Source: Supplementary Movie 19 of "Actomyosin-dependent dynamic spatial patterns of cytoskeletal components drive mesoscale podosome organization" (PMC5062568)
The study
The authors film human dendritic cells, grown from blood monocytes, on glass and map how components of podosomes (small actin-based adhesive structures grouped in clusters) move over time.

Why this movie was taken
It is a drug test. A cell expressing LifeAct-GFP, which labels F-actin, is filmed by confocal microscopy, one frame per 15 s, before and after adding 0.5 µM latrunculin A, an inhibitor of actin polymerization. The caption says the drug was added after 50 frames; a 'LatrunculinA' label is printed in the last frame. Right: fluorescence, shown as a 10-frame moving average. Left: computed flow map of the same field (image correlation over 10-frame windows); arrows give direction, arrow size and colour give speed (blue 0.00 to red 0.50 µm/min), drawn over a version of the images with static signal filtered out. Printed clock 0 to 19 min. Scale bar 10 µm. The caption mentions 100 frames; this file has 78.

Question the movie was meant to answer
Does blocking actin polymerization change the F-actin signal and its measured flow, and if so where and how?

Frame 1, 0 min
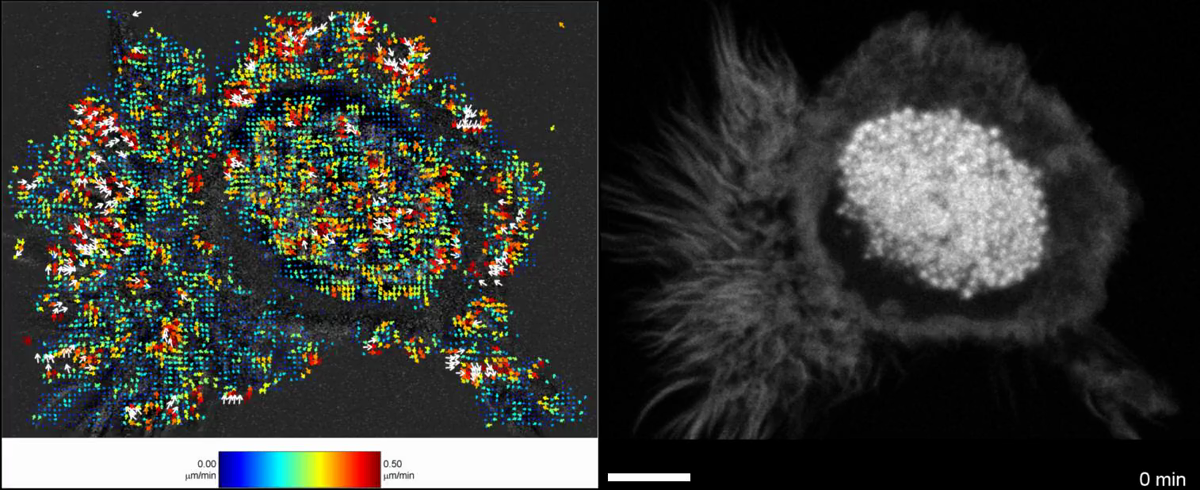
This human dendritic cell grips the glass through a large podosome cluster, the LifeAct-bright oval of hundreds of packed dots, about 25 µm across. Each dot is a podosome core. In other work, cores are dense, Arp2/3-built branched actin, ringed by integrins and adaptors such as vinculin and talin, and linked to neighbours by actomyosin cables. Cores persist only while actin monomers keep being added, so polymerization and myosin tension together make them grow, shrink and shift. Latrunculin A sequesters monomers, so the test is which F-actin structures depend on continual assembly, and whether their flow does too.

The drug is not yet in, and the cell appears well spread with an intact cluster. An actin-poor zone separates the cluster from a dimmer peripheral band, probably lamella and cortex, and one flank carries a fringe of fine actin bundles, perhaps retraction fibres or filopodia-like. Within the cluster, the flow map shows small patches moving in differing directions, mostly at intermediate speeds, which suggests local rearrangement without cluster-wide drift. The fastest patches lie mainly along the cell edge and in the fringe, where actin is probably remodelling or protrusions are moving. Because the averaging spans 2.5 minutes, faster core fluctuations are smoothed away.

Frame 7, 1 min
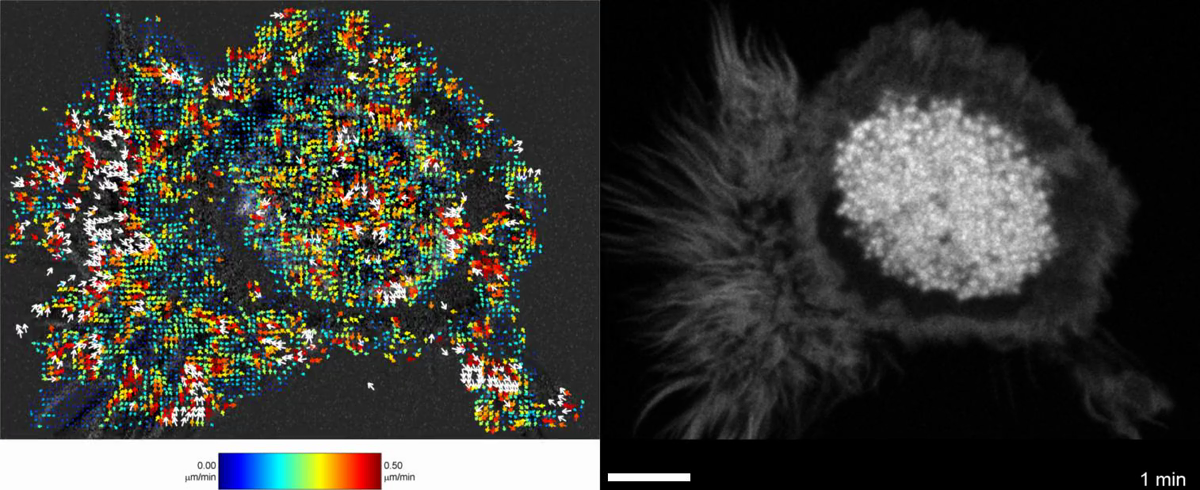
Before the drug, the cell keeps renewing its actin without losing its overall architecture. The podosome cluster stays intact, but its outline becomes more ragged and spreads slightly into the actin-poor zone, mostly on the sides facing the lamella. New cores forming at the rim, or existing ones being pushed outward, could both explain this. In the static-filtered image, signal strengthens at the cluster edge nearest the fringe, so actin content is probably changing there. Inside the cluster, the flow remains a shifting mosaic without a common direction.

The fringe changes more: scattered fast patches merge into a broader zone with speeds at or beyond the top of the scale, while the region nearer the cell body stays slower. Its bundles may be sliding, bending or being pulled in; correlation cannot separate these from polymerization. Overlapping averaging windows also make fast zones look more persistent than they are.

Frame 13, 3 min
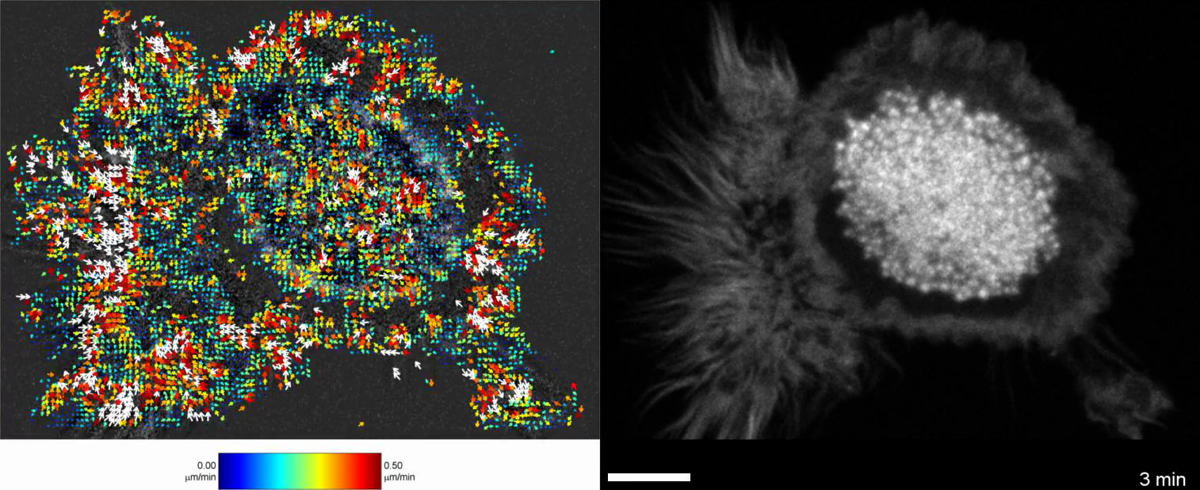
Still without drug, the cell keeps its podosome cluster in place while remodelling its rim. In the static-filtered image, the changing actin signal fades at the cluster edge facing the fringe and strengthens as an arc along the opposite, lamella-facing edge. There, individual LifeAct-rich cores stand about half a micrometre farther into the actin-poor zone, so cores are probably forming or shifting at that border; the earlier activity near the fringe was transient. Inside the cluster, fast patches remain about as common as before and directions stay mixed, consistent with local core rearrangement.

Fast motion persists in the fringe, condensing into a narrower band, and many arrows along its lower part point toward the cell body. That fits retrograde actin flow or bundles being drawn in, perhaps by myosin, though sideways bending would also register. The lamella edge becomes more scalloped and gains fast patches on the side away from the fringe, suggesting local protrusion or ruffling. These fluctuations are the untreated baseline against which the drug must be judged.

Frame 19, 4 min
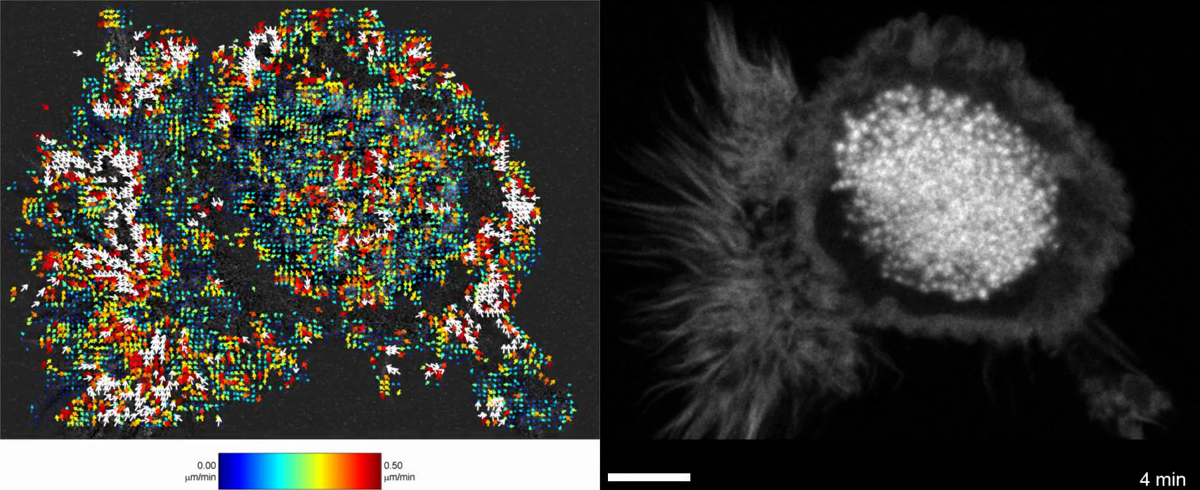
Still without drug, the cell begins to draw lamellar actin inward while its podosome cluster stays anchored. Along the lamella edge away from the fringe, the separate fast patches join over this minute into an almost continuous band, mostly beyond the top of the speed scale. LifeAct texture there drifts toward the cell body by roughly 0.1 µm/min on average, fastest near the tail-like extension, while the scalloped margin hardly moves. This fits retrograde flow, probably mixed with ruffling; new polymerization at the edge or myosin pull could drive it.

In the cluster, the arc of changing actin at the lamella-facing border weakens into diffuse patches, so activity there was short-lived. The lower fringe-facing flank dims and its border withdraws by about a micrometre, while the upper border still edges outward. Podosomes are probably being lost on one side as others form elsewhere, because flow directions stay mixed and the cluster does not travel as a whole.

The fringe keeps its fast zone, but its lower part breaks into patches, and actin-poor gaps at its base become slightly clearer. Bundles there may be separating or being pulled together, perhaps by myosin.

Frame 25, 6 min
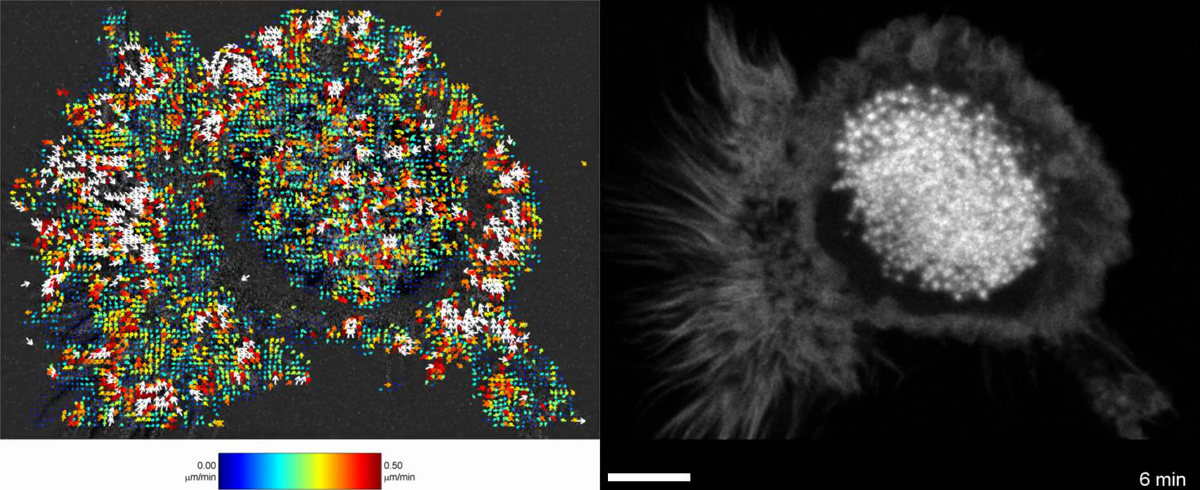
Still without drug, the cell trims the lamella-facing side of its podosome cluster. Outer LifeAct-rich cores there dim or disappear and the border pulls back by 1 to 2 µm, while the opposite border stays put. The extension of that side seen at 3 min was therefore reversible. Probably some edge podosomes disassemble as their actin turnover outruns assembly, though a small inward shift of cores would look similar. Inside the cluster, fast patches become slightly more numerous and scattered with directions still mixed, so local rearrangement increases without collective transport.

Around it, the nearly continuous fast band along the lamella breaks into separate patches, yet LifeAct texture keeps drifting toward the cell body at about 0.1 to 0.2 µm/min, and the margin beside the trimmed flank draws back by a few tenths of a micrometre. This fits continuing retrograde flow more than ruffling in place, and the network may be pressing on or remodelling that cluster border. In the fringe, the fast zone persists near the bundle bases, then widens and fragments, and flow lower down slows. The gaps at its base become more mesh-like, suggesting bundles are rearranging there. Even untreated, regional speed thus waxes and wanes within minutes.

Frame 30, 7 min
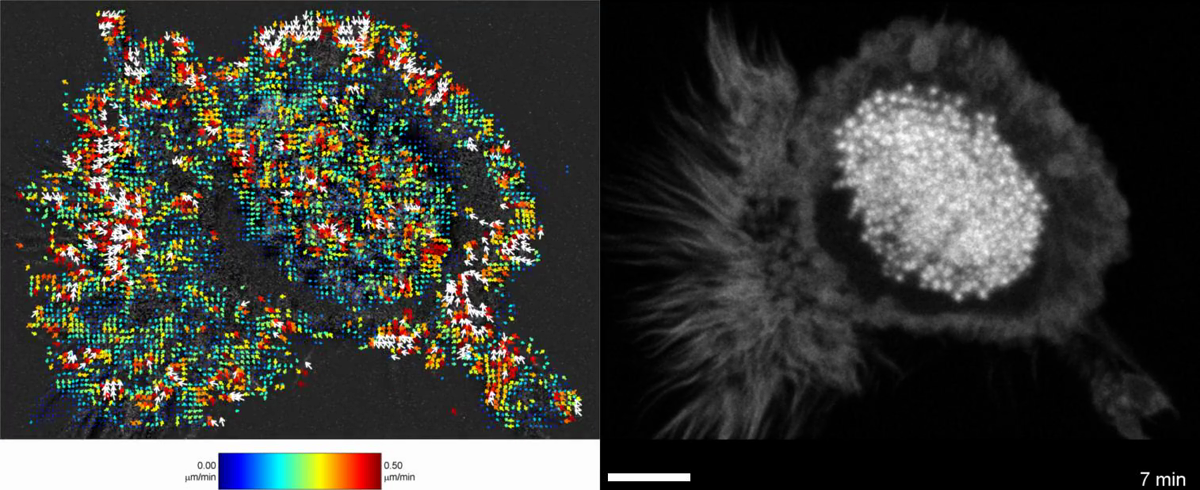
Still without drug, the cell keeps moving actin inward through the lamella, most clearly near its narrow tail-like extension. Over this minute the fast zone there leaves the margin and condenses into a band beside the actin-poor zone, and many of its arrows point toward the cell body. Because the outer edge barely shifts, retrograde flow or a ruffle folding back seems likelier than retraction of the whole margin; myosin pull or pushing by new polymer at the edge could drive either. The inward drift, about 0.1 µm/min, has now lasted for several minutes, which favours sustained retrograde flow over a single ruffle.

The podosome cluster quietens slightly: its fastest patches become fewer and smaller, directions stay mixed, and the LifeAct-rich cores keep their general arrangement, so the rise at 6 min was another passing fluctuation. In the fringe, the broad fast zone shrinks to a narrow strip across the bundles while the area nearer the cell body slows, so bundle movement is probably becoming more localised.

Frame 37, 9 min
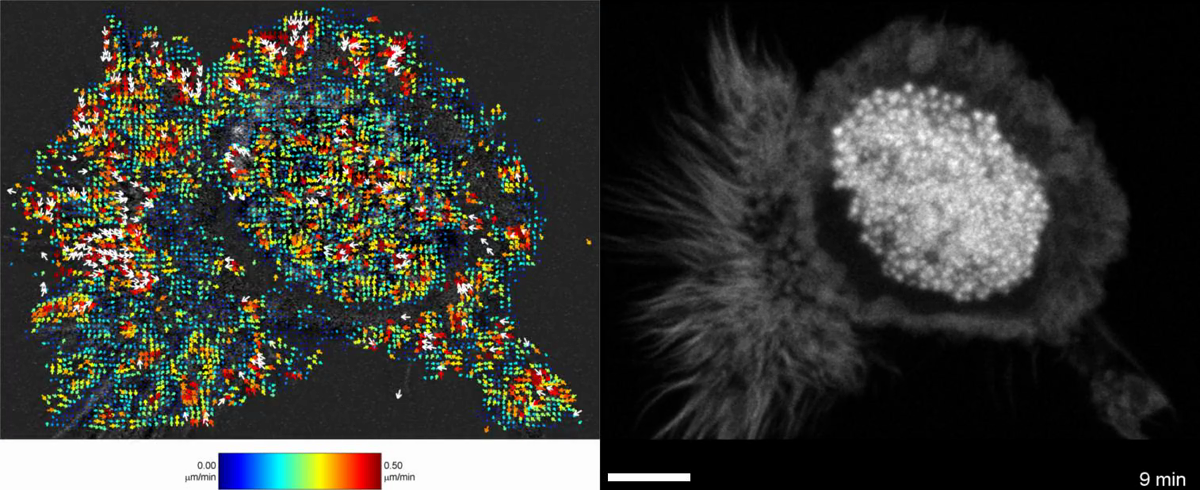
Still without drug, the cell adds or pushes out podosomes at the cluster border facing the fringe. A small fast patch builds there early in the interval and then shrinks, leaving a spot of changing actin in the static-filtered image where LifeAct-rich cores now stand almost a micrometre farther out. New core assembly would register as outward motion, so this need not be translocation. The lamella-facing border also recovers by about half a micrometre, suggesting that the trimming at 6 min was part of ongoing edge turnover. Inside the cluster, directions stay mixed.

The fast band near the tail-like extension breaks into scattered patches while the margin holds its position, but LifeAct texture there still drifts toward the cell body at about 0.1 µm/min; farther from the tail the drift almost stops. Retrograde flow is therefore weakening by region, not ending as a brief pulse. In the fringe, the fast zone breaks up along its upper part but persists lower down, and the large actin-poor gap at the bundle bases partly fills into a finer mesh, probably as bundles rearrange.

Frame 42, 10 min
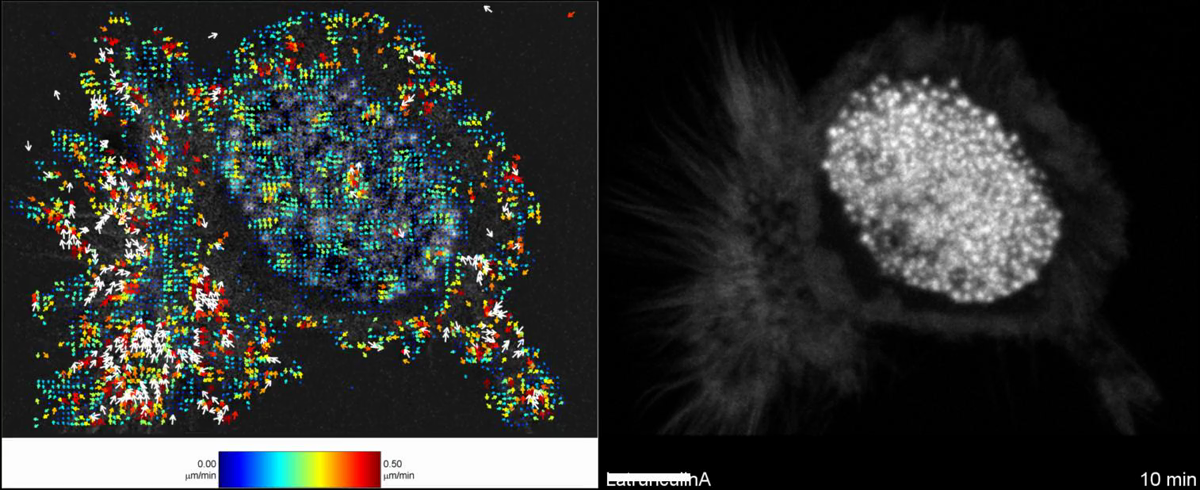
Latrunculin A is now in, and the cell's actin responds very unevenly. From the last untreated average to the first treated one, LifeAct drops by about 40% in the lamella, the fringe and the tail-like extension, but by only about 4% in the podosome cluster. Cores stand out more sharply as the haze between them thins, and an actin-poor gap opens near the fringe-facing side, roughly doubling in area. Thin networks and the actin between cores are probably lost faster than dense core actin; a defocus or simple rescaling would not sharpen the cores while dimming the periphery. The border reaches about a micrometre farther toward the tail, but cluster area stays within its untreated range.

Within the cluster, fast patches nearly vanish and flow turns mostly slow, while changing signal rises throughout in the static-filtered image. Actin is probably altering in place more than moving coherently, as expected if flow needs continual assembly. Inward drift in the lamella also stops. The lower fringe differs: a new fast zone has many arrows toward the cell body. Myosin may be pulling in bundles no longer renewed at their tips, although drug addition could disturb them mechanically.

The change comes in one step, so the treated images were evidently averaged separately, and the first already pools about 2.5 minutes of treatment. The printed clock therefore cannot time the onset.

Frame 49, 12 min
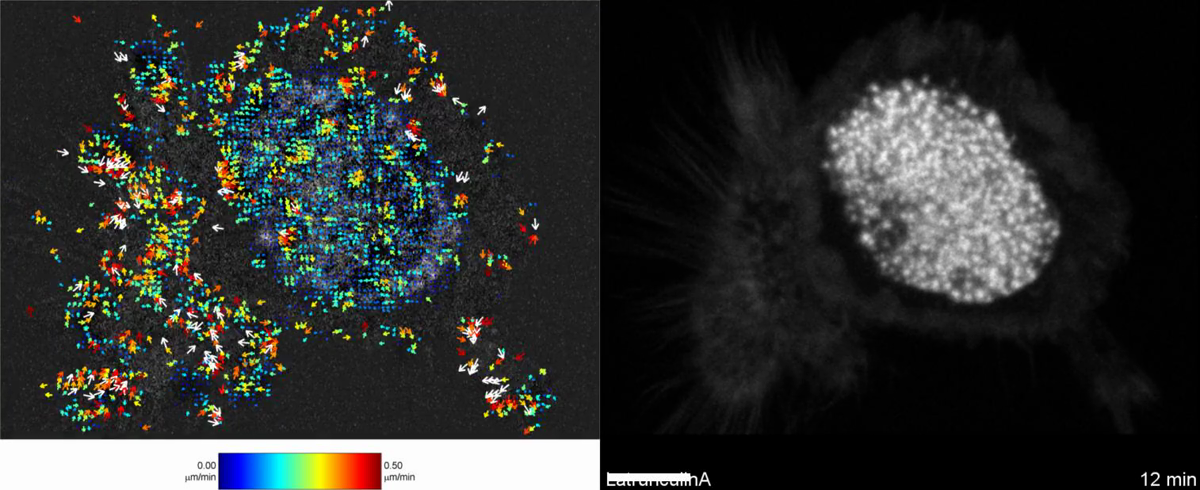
Under latrunculin A, the cell keeps losing its outer actin network while most podosome cores hold on. LifeAct falls by a further fifth to a third in the lamella, tail-like extension and fringe, but by only a few per cent in the cluster, probably because thin networks depend on rapid monomer addition and depolymerize once monomers are sequestered. Most cores stay in recognisable positions, more steadily than before the drug. The actin-poor gap near the fringe-facing side stays open without widening, and the border above it draws in by about half a micrometre; dense cores probably turn over more slowly or are better protected.

In the lower fringe, the bundles blur into a smoother patch with a rounded front, from which thin fibres still project. The cell edge there may be rounding up and leaving retraction fibres. The inward fast zone breaks up within about a minute into scattered, mixed arrows, so the pull I proposed at 10 min was brief. Arrows then vanish from much of the fringe and far lamella, which may mean too little signal to correlate rather than halted actin. In the cluster, flow stays mostly slow, with a few faster patches, mainly at the fringe-facing border.

These averages contain only treated frames, so the continuing fade is not a mixture of states before and after the drug.

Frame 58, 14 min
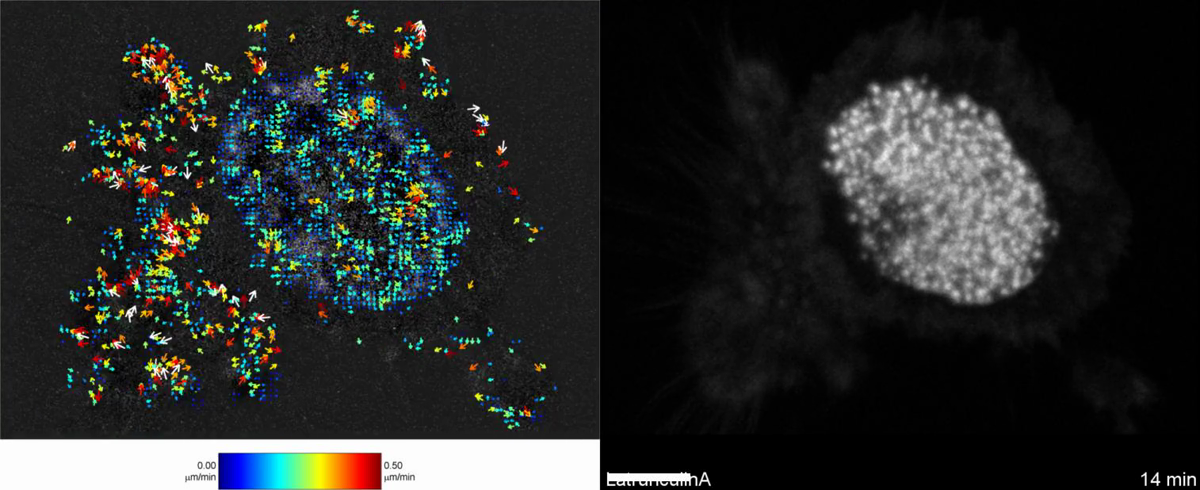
Under latrunculin A, the cell's loss of actin now reaches the podosomes as well as its thin outer networks. LifeAct fades by another fifth to a third in the lamella, tail-like extension and fringe, and by about a tenth in the cluster. The cluster stays in place, but about a tenth fewer cores can be told apart, and near its upper fringe-facing end neighbouring cores join into short bright chains. Cores are probably merging or shrinking as lost filaments are not replaced; the remaining cores keep their contrast, so general loosening or defocus explains this less well. The gap near the fringe-facing side grows slightly shallower, so loss there is not spreading steadily.

Cluster flow stays slow, the fast patches along the fringe-facing border disappear, and a few persist nearer the lamella. Changing signal concentrates near the rim, suggesting that actin there alters without much coherent transport.

Most fringe bundles become barely detectable, leaving two soft, rounded lobes with a few thin fibres projecting beyond them. This may be cell edge rounding up around retraction fibres, or membrane blebbing; LifeAct alone cannot tell. At the fringe base, a small patch briefly moves fast, although correlation in such dim actin is unreliable.

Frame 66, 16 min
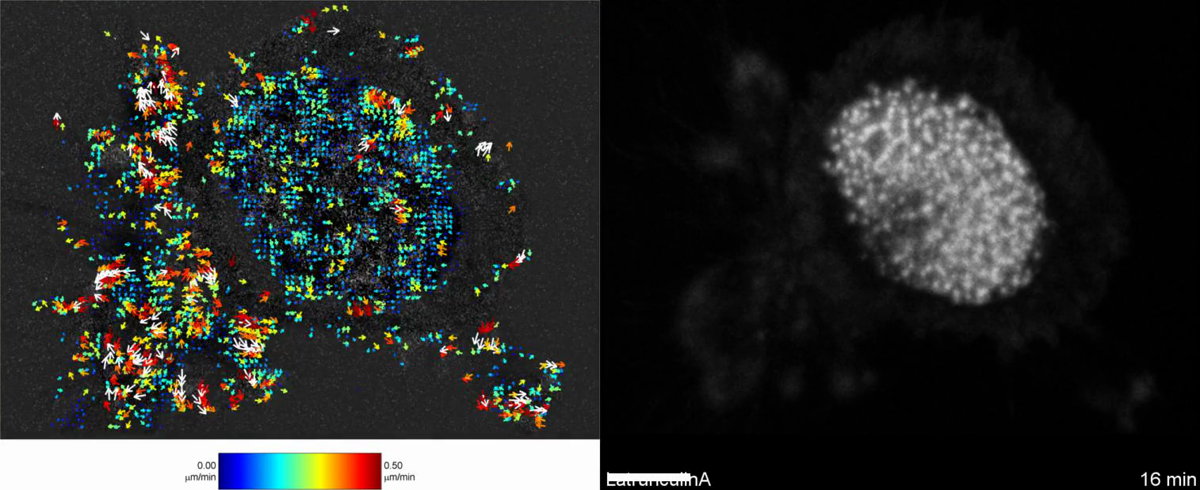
Under latrunculin A, the cell's outer actin now breaks up into isolated remnants instead of only fading. The fringe loses almost all its fine bundles, and LifeAct gathers there into soft-edged foci beside the rounded lobes, with a similar clump at the end of the tail-like extension. Surviving filaments probably collapse into aggregates; folding or blebbing membrane could look similar.

As these foci appear, the fringe flow map fills again with patches beyond the top of the scale. Many arrows point away from the cell body, and the LifeAct pattern itself shifts outward on average by about 0.1 µm/min, unlike the earlier inward pull. This is probably outward displacement or bulging of remnants rather than renewed polymerization, although uneven fading could bias the direction.

The podosome cluster now starts to shrink, by nearly a tenth in area. Its lower fringe-facing border withdraws most, by more than a micrometre, as cores there dim and the gap enlarges again; the lamella-facing border draws in by only a few tenths. Cluster LifeAct falls by almost another tenth. Loss of edge cores fits this one-sided retreat better than even contraction, though residual myosin tension may contribute. The changing-signal patches at the rim fade while mostly slow, mixed flow persists, with small fast patches toward the lamella.

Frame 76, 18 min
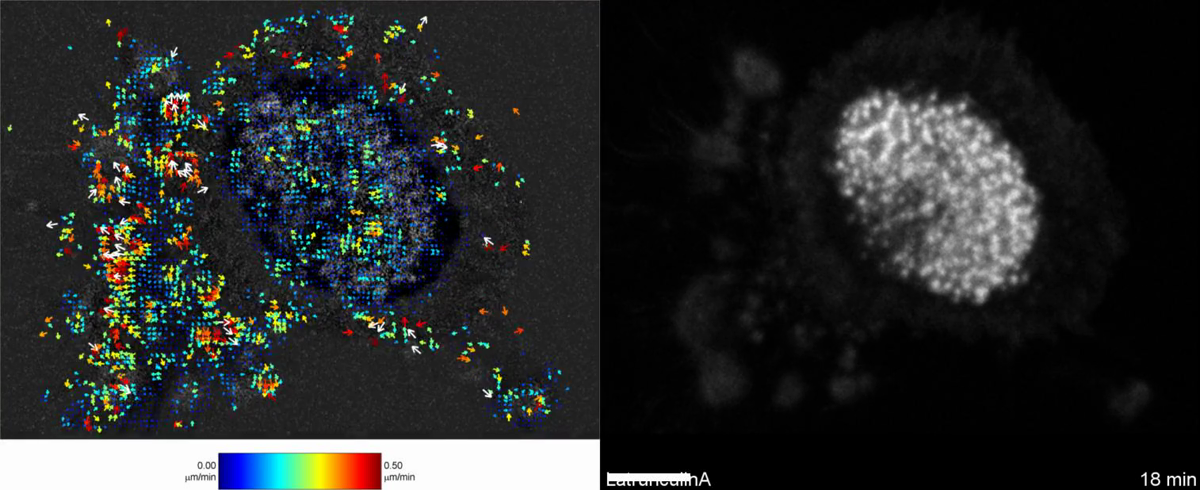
Under latrunculin A, the podosome cluster keeps shrinking while its flow runs down. Its area falls by about another tenth and most borders draw in by 0.3 to 1.1 µm, most on the lower fringe-facing flank. There cores fade and the gap widens to about 25 µm², while at the upper fringe-facing end the chains formed earlier brighten and condense. About a fifth fewer cores are resolved than at 16 min. The cell is probably losing cores on one flank and merging them elsewhere; residual myosin tension could also gather cores whose actin is no longer renewed.

Fast patches thin out until most remaining arrows are near the bottom of the speed scale, with directions still mixed. Changing signal rises across the cluster, but from about 17 min LifeAct brightens slightly in every region at once. A focus or display change is likelier than renewed polymer and may account for part of that rise.

In the fringe, the vague remnants condense into rounder, more discrete foci, and the tail-like extension's clump compacts too. A strip of the fringe still shifts outward while the fastest motion subsides, which supports a passing collapse into aggregates, though blebs remain possible. The lamella stays faint but keeps its outline, so the cell has lost much F-actin there without obviously detaching.

